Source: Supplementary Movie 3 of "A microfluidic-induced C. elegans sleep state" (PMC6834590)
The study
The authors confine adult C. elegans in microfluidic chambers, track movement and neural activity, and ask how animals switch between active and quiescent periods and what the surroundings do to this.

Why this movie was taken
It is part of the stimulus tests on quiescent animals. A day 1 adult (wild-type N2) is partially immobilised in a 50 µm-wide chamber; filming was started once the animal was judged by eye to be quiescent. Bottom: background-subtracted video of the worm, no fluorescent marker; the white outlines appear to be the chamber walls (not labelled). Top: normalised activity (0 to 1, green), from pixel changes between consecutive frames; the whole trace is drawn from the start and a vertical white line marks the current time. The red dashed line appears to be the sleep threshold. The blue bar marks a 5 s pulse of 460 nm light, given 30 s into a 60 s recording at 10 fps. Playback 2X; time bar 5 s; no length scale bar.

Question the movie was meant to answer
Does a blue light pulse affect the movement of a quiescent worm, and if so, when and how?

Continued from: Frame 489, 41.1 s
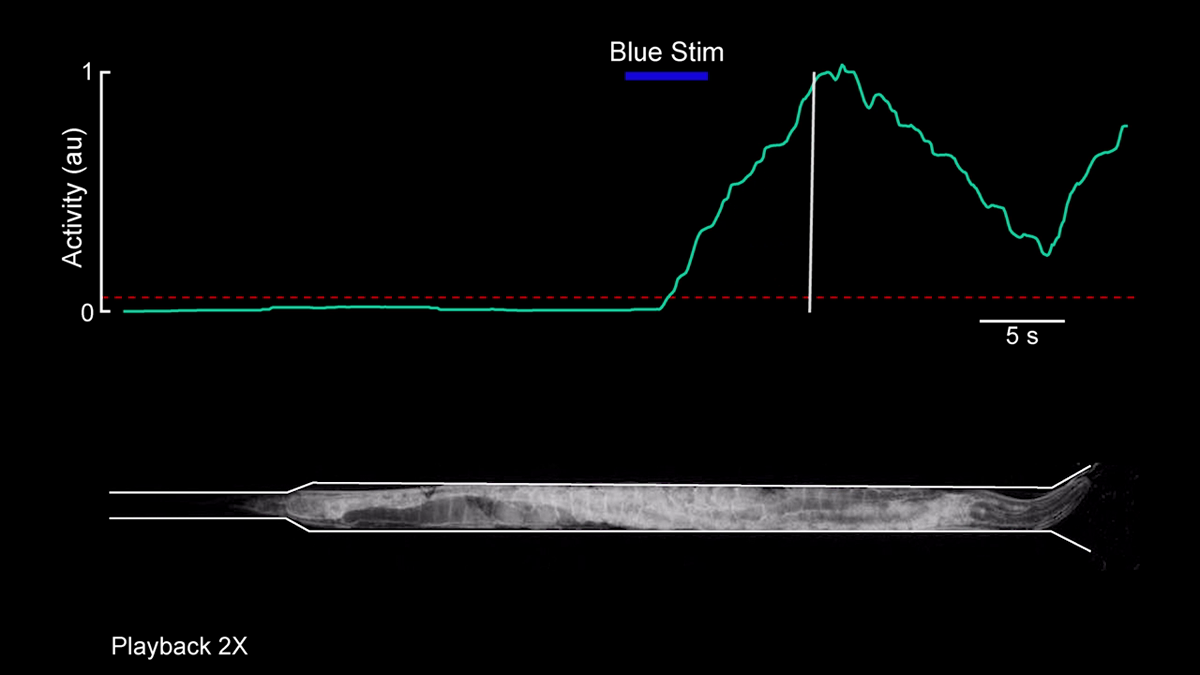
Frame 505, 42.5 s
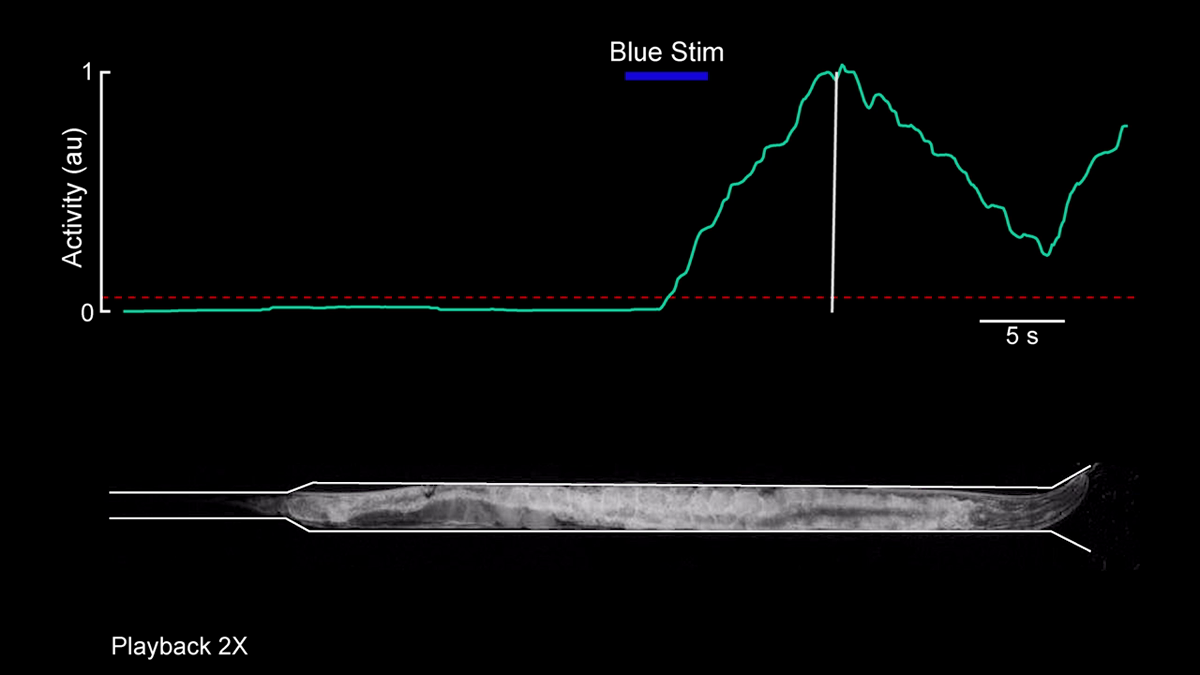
The worm is still aroused 7.5 s after light-off, but its head has shifted from swinging to holding: the bend reached at 41.1 s stays on the same side and curves more strongly against the opening by 42.5 s. This hold is about twice as long as earlier ones, so muscle on the concave side is probably still contracting while the next alternation is delayed, perhaps with the wall helping.

The trunk and tail do not clearly travel. Yet the dark area in the posterior body narrows and a dark lengthwise band becomes clearer in the anterior trunk, so the internal organs shift relative to the view, probably through a slight body roll or squeezing by body-wall muscle.

Activity levels off near its maximum, with a small dip. If the trailing window is about 10 s, the first evoked movements are now leaving it, so from here its slope compares present movement with movement 10 s earlier. The plateau therefore does not show that arousal has ended.

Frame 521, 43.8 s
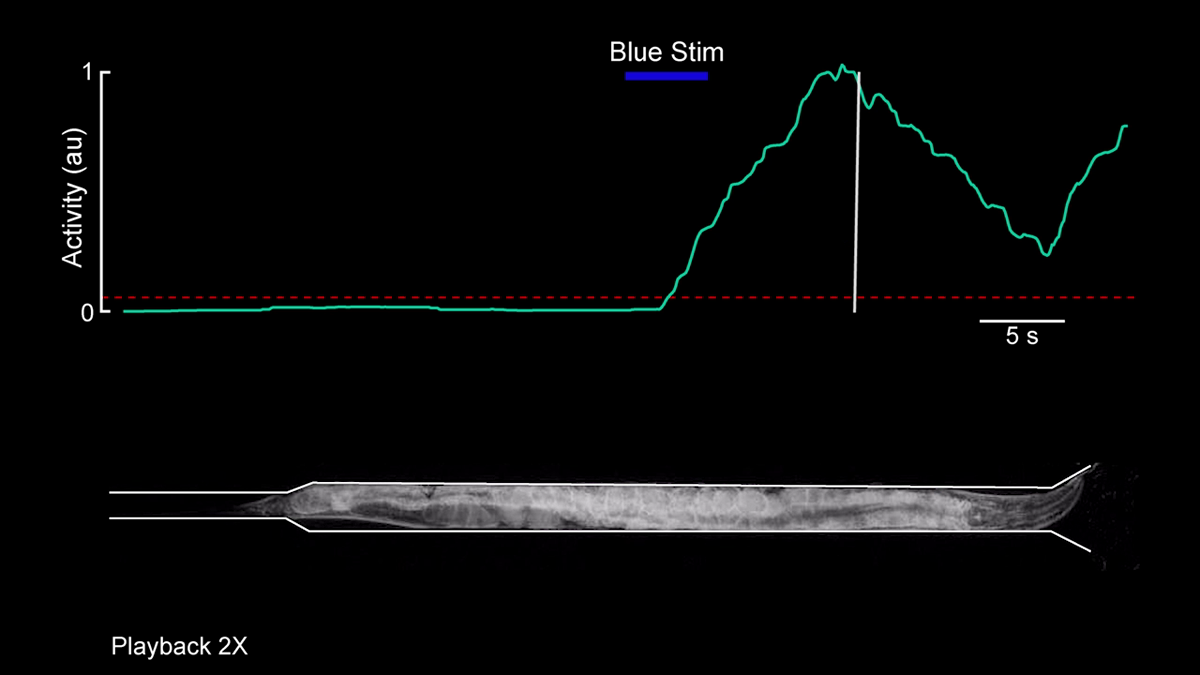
The worm is still aroused almost 9 s after light-off, but the visible drive has moved from head to posterior body. The head keeps its bend on the same side, its tip only easing back slightly, so the head muscles are probably holding tone rather than alternating. Behind the mid-body, mostly after 43 s, the body leaves the wall it had pressed against and moves to the other, opening a gap on the opposite side, as the tail pulls toward the trunk. A bend reversing there fits posterior motor neurons alternating dorsal and ventral muscle. The internal contents redistribute with it, so a body roll could still contribute.

From the posterior body to the front of the intestine, the trunk creeps about 4 µm headward, while the terminal bulb does not. The rear is therefore advancing again in a small step, still against a head that stays put.

Activity peaks near 43 s, then starts to fall despite this movement. With a trailing window of about 10 s, the vigorous first swings are now dropping out, so the fall need not mean a return to quiescence.

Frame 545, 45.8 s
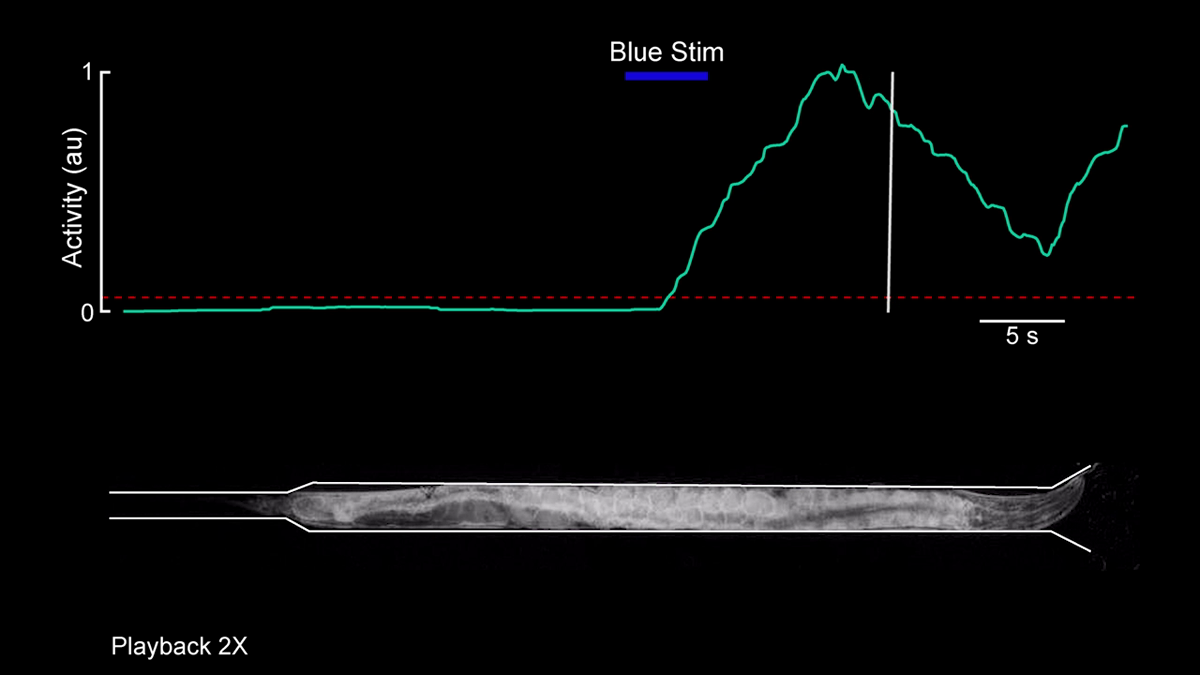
The worm stays aroused almost 11 s after light-off, and its posterior body now reverses the bend it had just made. From 43.8 to about 44.5 s the posture is nearly held. The body behind the middle then swings back, leaving the wall it had reached and opening a gap there by 45.8 s, and the dark internal region becomes arched. This return supports alternating dorsal and ventral muscle contraction in the posterior body, although elastic recoil or a body roll could contribute.

With the swing, the posterior body and mid-trunk advance about 8 µm headward and the anterior trunk 3 to 5 µm. The terminal bulb stays in place and the head keeps its strong bend, so its muscles probably hold tone while the posterior works separately. Bending of the rear is thus coupled to forward movement of the rear, as in forward drive, and the front trunk is compressed further.

Activity dips, rebounds near 45 s as the posterior moves, then falls. The rebound also comes about 10 s after a slower stretch of the early climb, so quiet time leaving the suspected averaging window may add to it; it need not mean a new rise in arousal.

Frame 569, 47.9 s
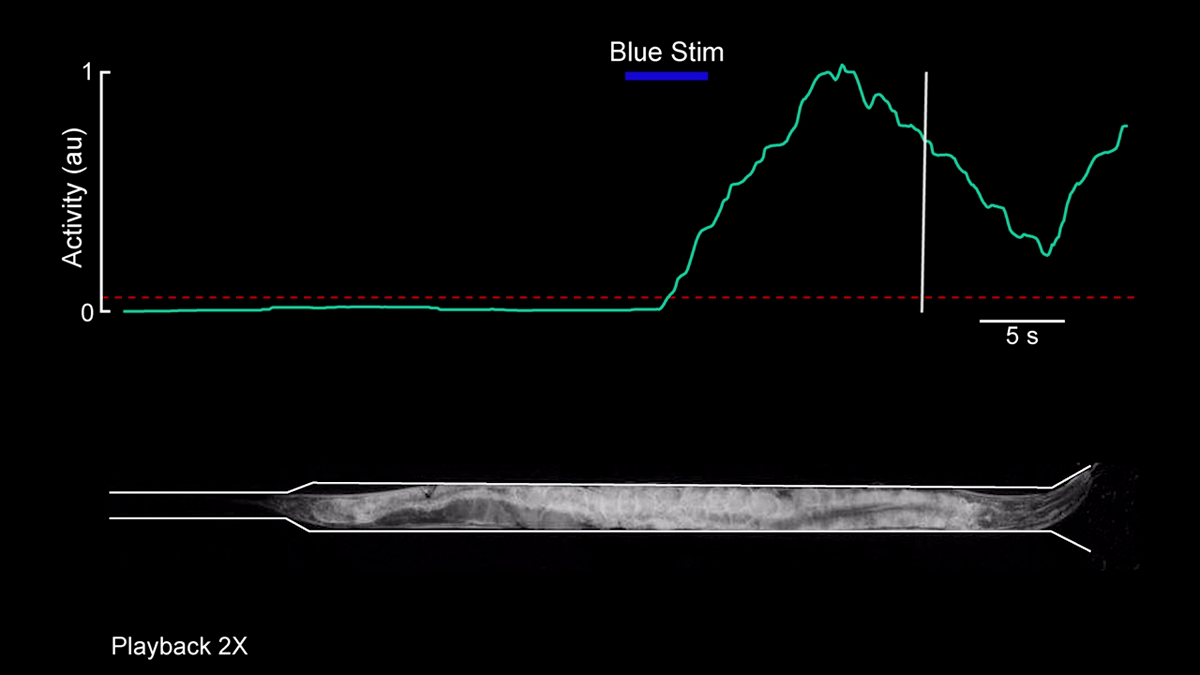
The worm stays aroused almost 13 s after light-off, but its movements are now smaller and no longer include full head swings. The head tip reaches slightly farther into the opening by about 46.5 s while keeping its bend on the same side. The muscles there are probably holding tone, with the wall helping.

From 45.8 to about 47 s the posterior body, mid-trunk and anterior trunk all slide headward by about 6 to 8 µm, and by 47.9 s the terminal bulb has come forward by a similar amount. The tail narrows out of the channel mouth with them. With every part moving the same way, this is a short forward translation rather than shortening of the posterior, and it fits forward locomotor drive. The worm then holds its new place.

Activity falls, pauses near 46.5 to 47 s, then falls again. Ten seconds earlier the head swung, held and swung again, so the matching steps strengthen the trailing-window reading. The decline does imply less movement now than then, but not a return to quiescence.

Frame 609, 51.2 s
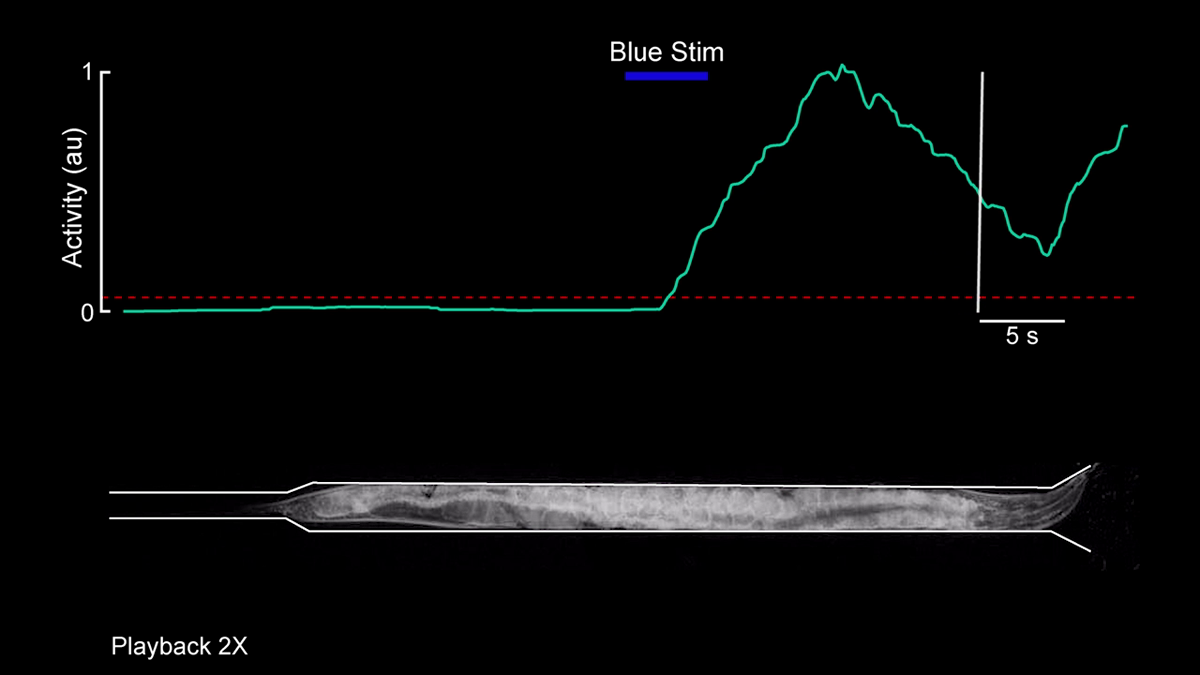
The worm pauses for about 2 s, then its posterior body moves again, so at 16 s after light-off its arousal now shows as separate bouts. From 47.9 to about 50 s, the head keeps its bend and the trunk and tail are nearly still. By 51.2 s, the body behind the middle swings back across the channel, closing the gap it had left on one side and opening one on the other, while the tail swings off the wall it lay against. Posterior muscle is probably reversing its bend, with elastic recoil possibly helping. The head tip eases back slightly without swinging across.

The posterior and mid-trunk neither slip back nor advance by more than a few micrometres. The headward position they reached earlier is therefore held through both the pause and the new bend, so it is not simply springing back when movement stops.

Activity holds flat from 48.5 to 49.6 s, then falls to about half of maximum. The flat stretch fits a trailing window in which one quiet period replaces another, from about 10 s earlier; the fall fits vigorous head swings leaving it. The pause could be waning arousal or ordinary rest between bouts, and the smoothed trace would hide so short a stop.

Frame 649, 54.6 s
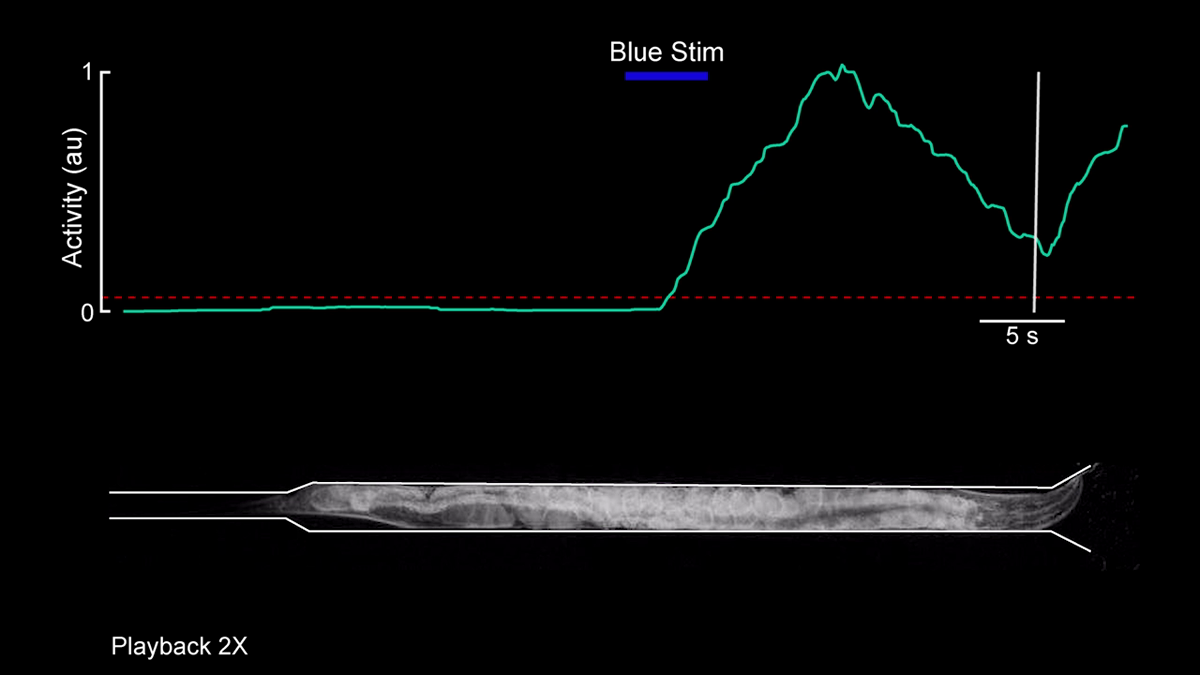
The worm's motor system is now only weakly driven: almost 20 s after light-off, it holds its posture for about 2 s, then makes one small posterior movement. The head keeps its bend on the same side and its tip draws back slightly, without swinging. Near 54 s, the body at the narrow-channel end presses toward one wall, a gap widens on the other side, and the posterior contents rearrange. Local muscle contraction, squeezing or slightly rolling the body, is probable. The trunk moves by no more than about 2 µm along the chamber and keeps its headward position.

Activity falls from just under half to about 0.3 of maximum in steps: flat to about 52.6 s, down by about 53.3 s, then nearly flat. The drop matches the posterior bend of about 10 s earlier leaving the suspected trailing window while little replaces it, so current movement really is weaker. Evoked arousal may be fading, or this may be a lull between bouts. Activity remains well above the probable sleep threshold, but an averaged trace would stay there through a brief stop, so renewed quiescence cannot be judged from it yet.

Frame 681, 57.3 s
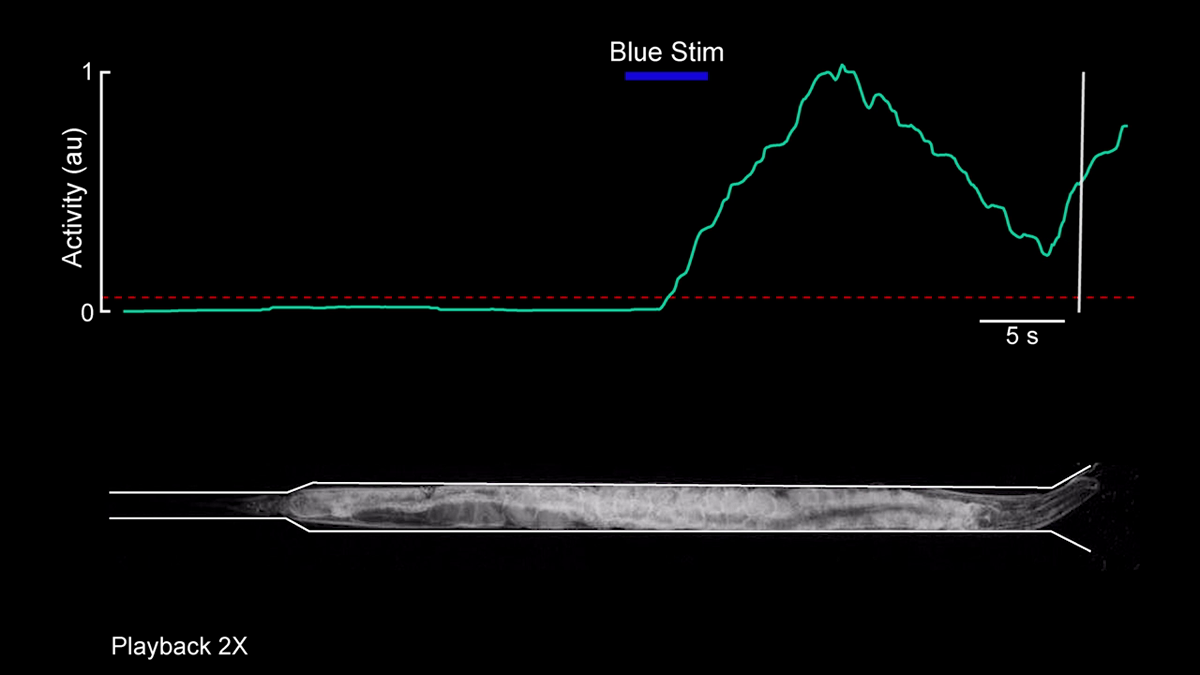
The worm's motor system picks up again 22 s after light-off, with no new stimulus: after a nearly still first second, the head reaches out while the rest of the body slides back. The head tip begins to reach out by about 56 s, and by 57.3 s the head is straighter and farther into the opening, still angled to the same side, with the terminal bulb several micrometres farther forward. From about 55.5 s the tail end slides about 20 µm into the narrow channel, and the posterior body, mid-trunk and anterior trunk all move tailward by 8 to 11 µm.

The stretch between bulb and mid-trunk, compressed since the first response, is therefore lengthening. Anterior muscle probably relaxes and the pressurised body recoils, with active unbending of the head; a backward drive of the trunk would also fit.

Activity bottoms at about 0.25 near 55 s, well above the probable sleep threshold, then climbs past half of maximum. The suspected trailing window is shedding earlier movements, so this rise means present movement exceeds that of 10 s before. The weak phase was therefore a lull, not a lasting return to quiescence. Persistent arousal expressed in bouts fits better than a simple fading response, although a new spontaneous bout is possible.

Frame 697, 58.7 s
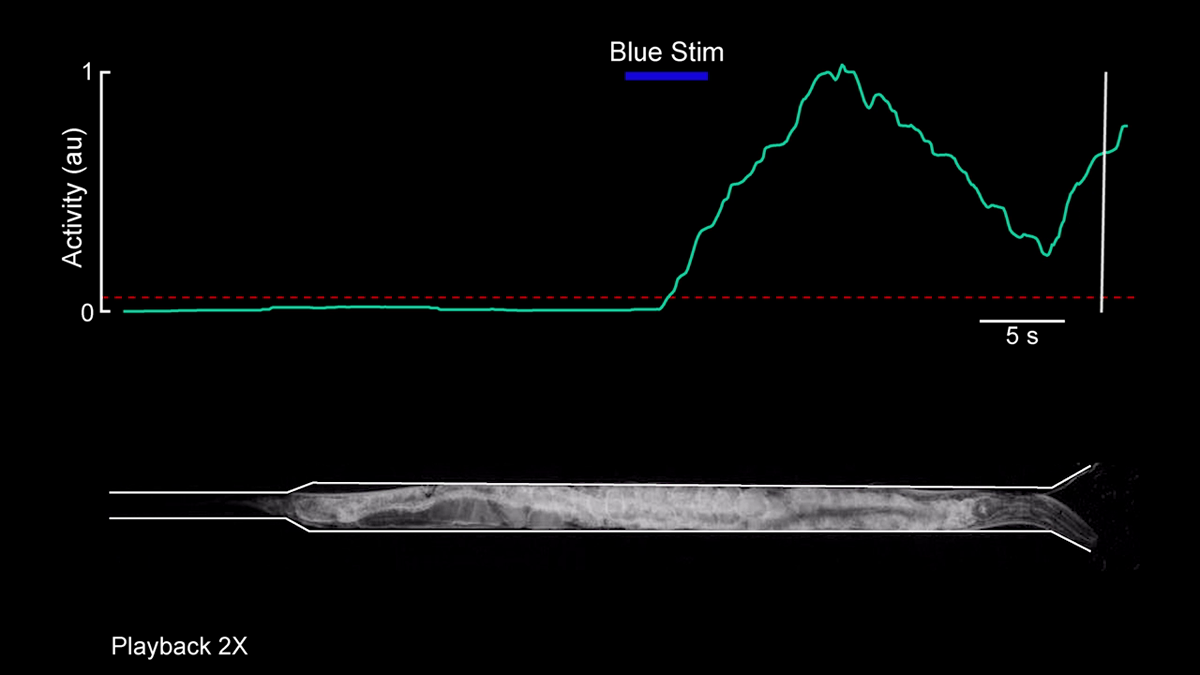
The worm resumes full head bending almost 24 s after light-off, so its aroused motor state has outlasted the 5 s pulse several-fold. The head, held on one side since about 41 s, turns its tip toward the other side by about 57.8 s and lies curved against the opposite side of the opening by 58.7 s. Opposing head muscles have probably switched roles again. The head extension seen at 57.3 s now looks more like the start of this swing than elastic recoil alone.

The posterior joins in: near the narrow channel the body leaves one wall, opening a gap, and the dark internal region arches, suggesting a local bend with perhaps some roll. The trunk keeps sliding backward, by about 5 µm in the posterior and 9 to 10 µm toward the front, and the terminal bulb draws back by a similar amount as it crosses to the other side. With the whole trunk moving one way, this is a short backward displacement. A reversal drive is one guess; recoil after the long headward push is another.

Activity rises to about two-thirds of maximum, then its slope eases. The 10 s earlier leaving the suspected window was largely quiet, so the rise reflects new movement. Light evoking lasting, bout-like arousal fits best, but a late spontaneous bout cannot be excluded in one trial.

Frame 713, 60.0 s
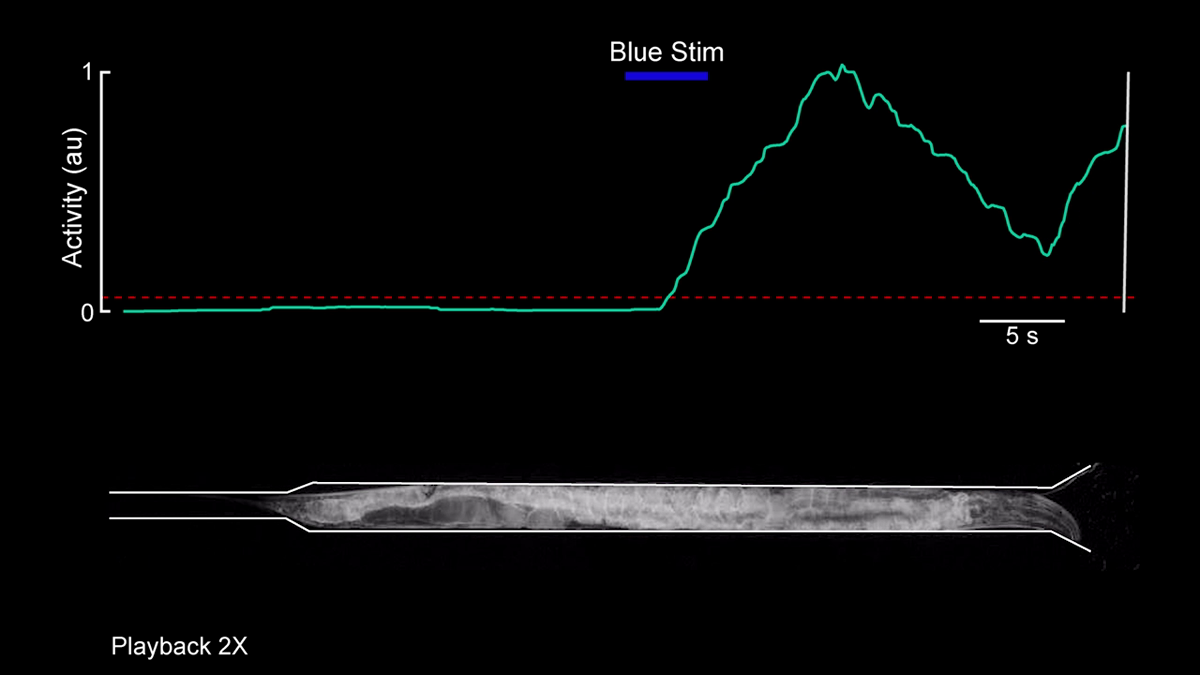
The worm ends the recording still aroused, 25 s after light-off, but now only its head end clearly moves. The head keeps its new bend and curls more tightly while its tip draws back, and the terminal bulb follows tailward by about 7 µm. The mid-trunk and posterior body shift by no more than a few micrometres, with no common direction, so the backward slide of the last seconds has stopped and this is a shortening at the front, probably muscle contracting on the concave side of the bend. Some body roll could contribute. The rear half remains well headward of its resting place before the light.

Activity climbs slowly to about 59.3 s, then jumps to just over three-quarters of maximum. The worm was nearly still 10 s earlier, so the jump reflects present movement.

Overall, a quiet worm began a whole-body movement about 2 s into the pulse and stayed active in bouts without re-entering quiescence. Light-evoked arousal is the best explanation, although one trial without a no-light control cannot prove it, nor show that the earlier stillness was sleep.

